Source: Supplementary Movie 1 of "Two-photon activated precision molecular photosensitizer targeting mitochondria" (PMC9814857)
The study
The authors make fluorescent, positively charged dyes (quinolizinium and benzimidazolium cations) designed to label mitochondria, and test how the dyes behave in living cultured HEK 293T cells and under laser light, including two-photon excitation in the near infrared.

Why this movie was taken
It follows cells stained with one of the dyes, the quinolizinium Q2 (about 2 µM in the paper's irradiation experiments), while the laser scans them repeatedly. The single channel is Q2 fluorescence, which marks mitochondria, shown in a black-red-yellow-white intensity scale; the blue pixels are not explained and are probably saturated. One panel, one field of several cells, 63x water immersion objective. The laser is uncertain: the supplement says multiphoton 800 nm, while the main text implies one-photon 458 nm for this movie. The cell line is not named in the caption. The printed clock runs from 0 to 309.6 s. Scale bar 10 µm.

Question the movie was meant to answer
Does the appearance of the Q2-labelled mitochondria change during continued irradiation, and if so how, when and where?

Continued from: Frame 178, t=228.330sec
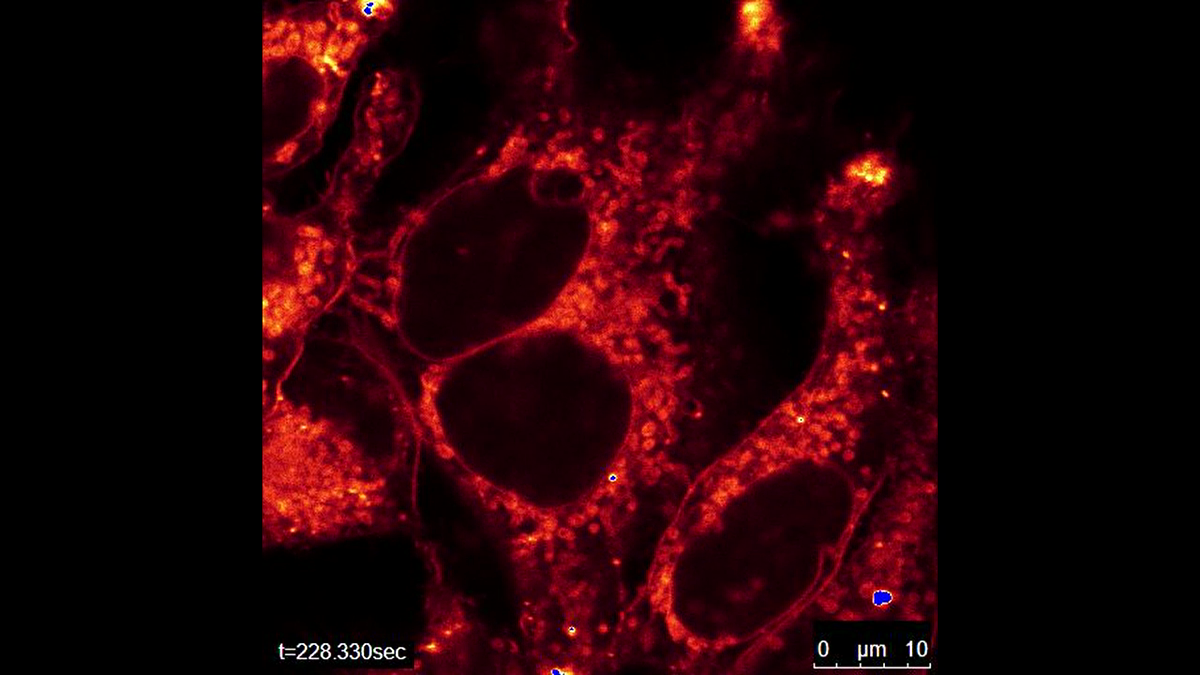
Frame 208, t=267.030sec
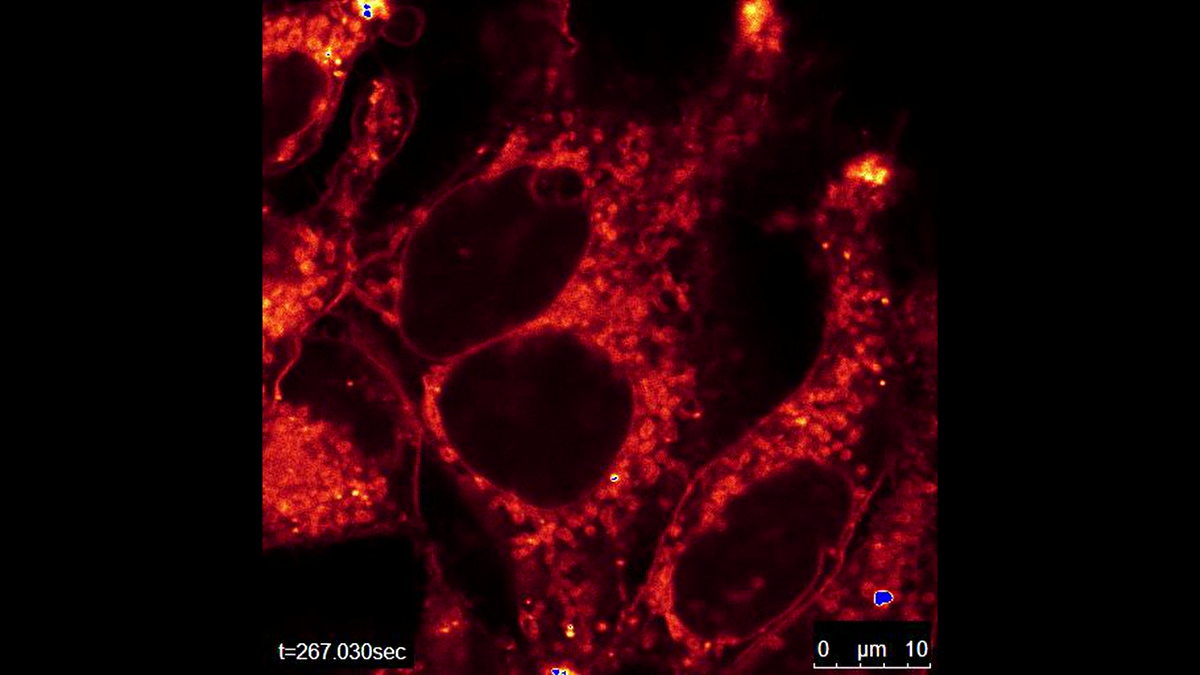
The damage now reaches the cell surface: the upper-left cell puts out what is probably a plasma-membrane bleb. A small bud appears beside its bright tip at about 232–236 s, inflates to a thin-walled sphere about 3.3 µm across by 248 s, and levels off near 3.5 µm by 255 s, with a dark interior free of visible mitochondria. Steady growth from a bud over about 20 s fits inflation better than a structure drifting into focus, and resembles the 10–20 s given for rapid blebbing in other work [PMC5709380]. In other cells, blebs form where the membrane detaches from the actin cortex and cytoplasmic pressure pushes it out. Photooxidative damage or ATP loss could weaken that attachment here, although a swollen vesicle remains possible. One bleb does not establish cell death.

The finger-like mitochondria between the left-hand cell and upper central nucleus shift into converging strands from about 240 s, perhaps as the cell margin deforms. Elsewhere, ring-like mitochondria and the bent chain largely persist. The right-hand cell's once-saturated spot stays below saturation, while the one beside the lower central nucleus remains saturated. Nuclei remain dark, so no new wave of Q2 release accompanies the bleb.

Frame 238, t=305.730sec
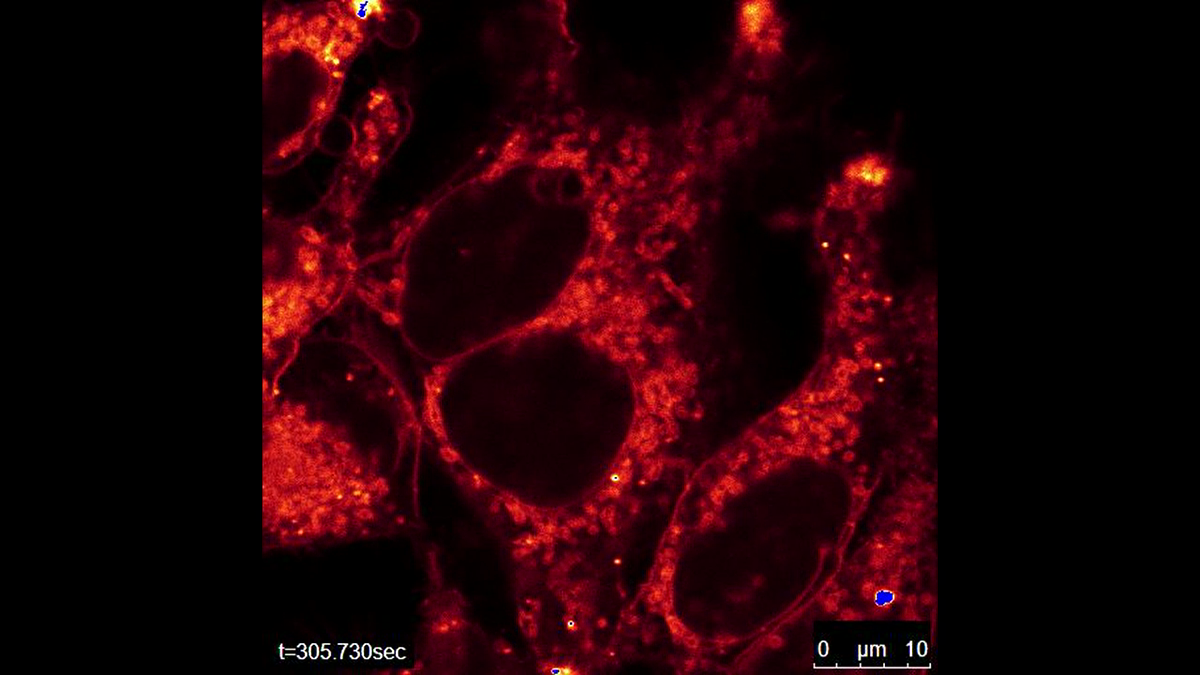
Surface damage is spreading: a second probable plasma-membrane bleb forms, this time in the gap between the upper-left cell and the neighbouring process. A faint haze marks the site from about 279 s, an arc is visible by 286 s, and by 290–294 s it is a thin-walled, nearly closed outline about 3 µm across, with no mitochondria inside. The arc springs from the upper-left cell's margin, so that cell is probably its parent, and its far side comes to lie against the process. The first bleb persists. Appearance within seconds fits pressure inflating membrane freed from a weakened actin cortex, but the early blur means that a sphere moving into the focal plane could look similar. Two blebs make local cortical failure more likely without proving death.

In the process, the mitochondria become plumper and more separate by 306 s, consistent with further swelling or movement. At the central cells' right margin, the bent chain straightens into a rod; it can be followed throughout, so at least one elongated mitochondrion survives there.

Nuclei stay dark and most mitochondria keep their ring-like form. Rapid Q2 release therefore came first, lasting structural damage followed, and nothing here shows recovery.

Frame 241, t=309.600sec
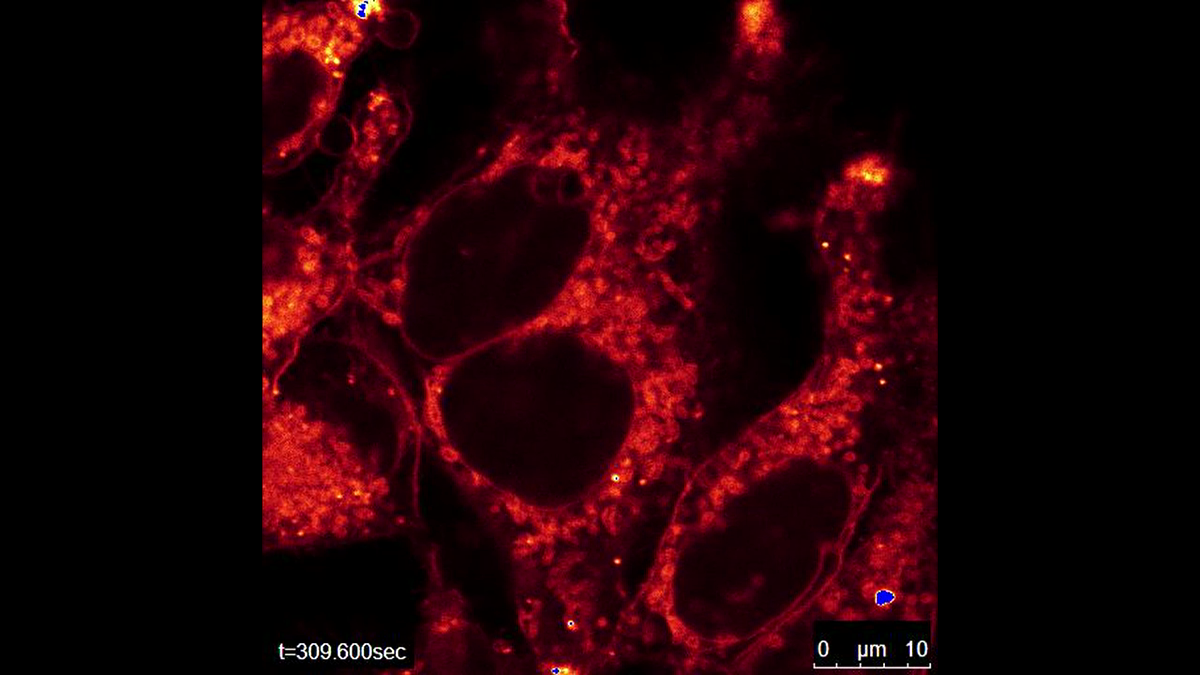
The cells do not change visibly over these last four seconds, so the movie ends with the mitochondria in a damaged, nearly stationary state. They remain mostly stained rims around darker centres, a few short rods survive at the central cells' right margin, and the nuclei stay dark. Both probable blebs keep their size, so neither is visibly inflating or retracting now. A few small bright spots shift by a fraction of a micrometre, which passive motion could explain.

Across the recording, most Q2 leaves the mitochondria within about the first minute, at different times in different cells. Rounding begins early but continues long after, and the surface changes come last. This order fits photosensitised loss of inner-membrane potential followed by swelling and weakening of the cortex. However, potential and reactive oxygen were not measured here, and without unirradiated cells in view the movie alone cannot prove that light was the cause.

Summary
Q2 is a lipophilic cation that initially stains thin, branched mitochondria in the central cells and shorter, rounder ones in some neighbours, leaving nuclei and cytosol nearly dark. Its retention probably depends on inner-membrane potential and on membrane binding.

Tubules begin beading by about 8–15 s. Meanwhile cytosol, nuclear rims and some nuclear interiors brighten: from about 11 s in the upper-left and far-right cells, by 23 s in the large right-hand cell and from about 19–23 s in the central cells. The lower-left cell's interior also fills from about 20 s, but its beads hold until about 39 s. Total signal first rises by about a third on the display scale, peaking at 31–35 s. By about 60–75 s, mitochondrial contrast has fallen sharply, and freed dye outlines nuclear envelopes and probably ER and plasma membrane.

Decline then slows. From about 110 s, more mitochondria show stained rims around darker centres, consistent with swelling. Two probable plasma-membrane blebs appear, one growing from a bud at about 232–255 s and one at about 279–294 s. At 309.6 s a few rods survive, and no mitochondrial recovery is evident. Photosensitised oxidation could link these events, but was not measured.

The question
Yes, the Q2-labelled mitochondria change, and the movie shows how, when and where clearly. Tubules at 0 s become beads and short rods by 15–31 s, while Q2 redistributes to cytosol and other membranes, cell by cell. Comparing 0, 31 and 112 s shows this best: mitochondria dim as nuclear rims and cell edges gain signal, and total signal is higher at 31 s than at the start, so bleaching alone cannot explain it. The 228 and 309.6 s frames show persistent ring-like mitochondria and little further dye loss. The change affects nearly every cell, unevenly.

The cause is only partly answered. The timing fits light damage, and the authors' supplement states that irradiation without Q2 causes none, but that control is not shown. Supplementary Movie 2, also irradiated with Q2, shows a similar loss of mitochondrial contrast. There is no unirradiated control, potential or oxygen-radical measurement, and the laser is uncertain.

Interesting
Neighbouring cells fail at different times under the same scan. Dye load, antioxidant capacity or depth in the focal plane could set tolerance. The delay is clear, its cause unknown. Initial Q2 signal could be correlated with release time in many cells, with a ROS scavenger and z-stacks.

The early rise in total signal could mean that Q2 is self-quenched in mitochondria and brightens on release, as reported for TMRM after uncoupling [PMC3587568]. The rise is clear here, but Movie 2, which starts with many saturated pixels, does not show it. Fluorescence-lifetime imaging would test this.

The dark round body against the upper central nucleus gains a stained rim by 31 s, looks partitioned at 228 s and resembles two adjoining rings at 309.6 s. It could be swollen ER, a nuclear-envelope herniation or a micronucleus. The change is fairly clear, but optical drift could contribute. ER, lamin and DNA markers with z-stacks would distinguish these.

Late, mitochondria-free blebs suggest cortical weakening or failed volume control after mitochondrial injury. Blebs also form in cells loaded with light-activated, mitochondria-targeted triphenylamines [PMC4780088]. I am fairly confident that the first is a bleb, less so for the second, and not that they follow from ATP loss. Plasma-membrane and actin markers, an ATP sensor and a death dye, with irradiation stopped at different times, would test this.

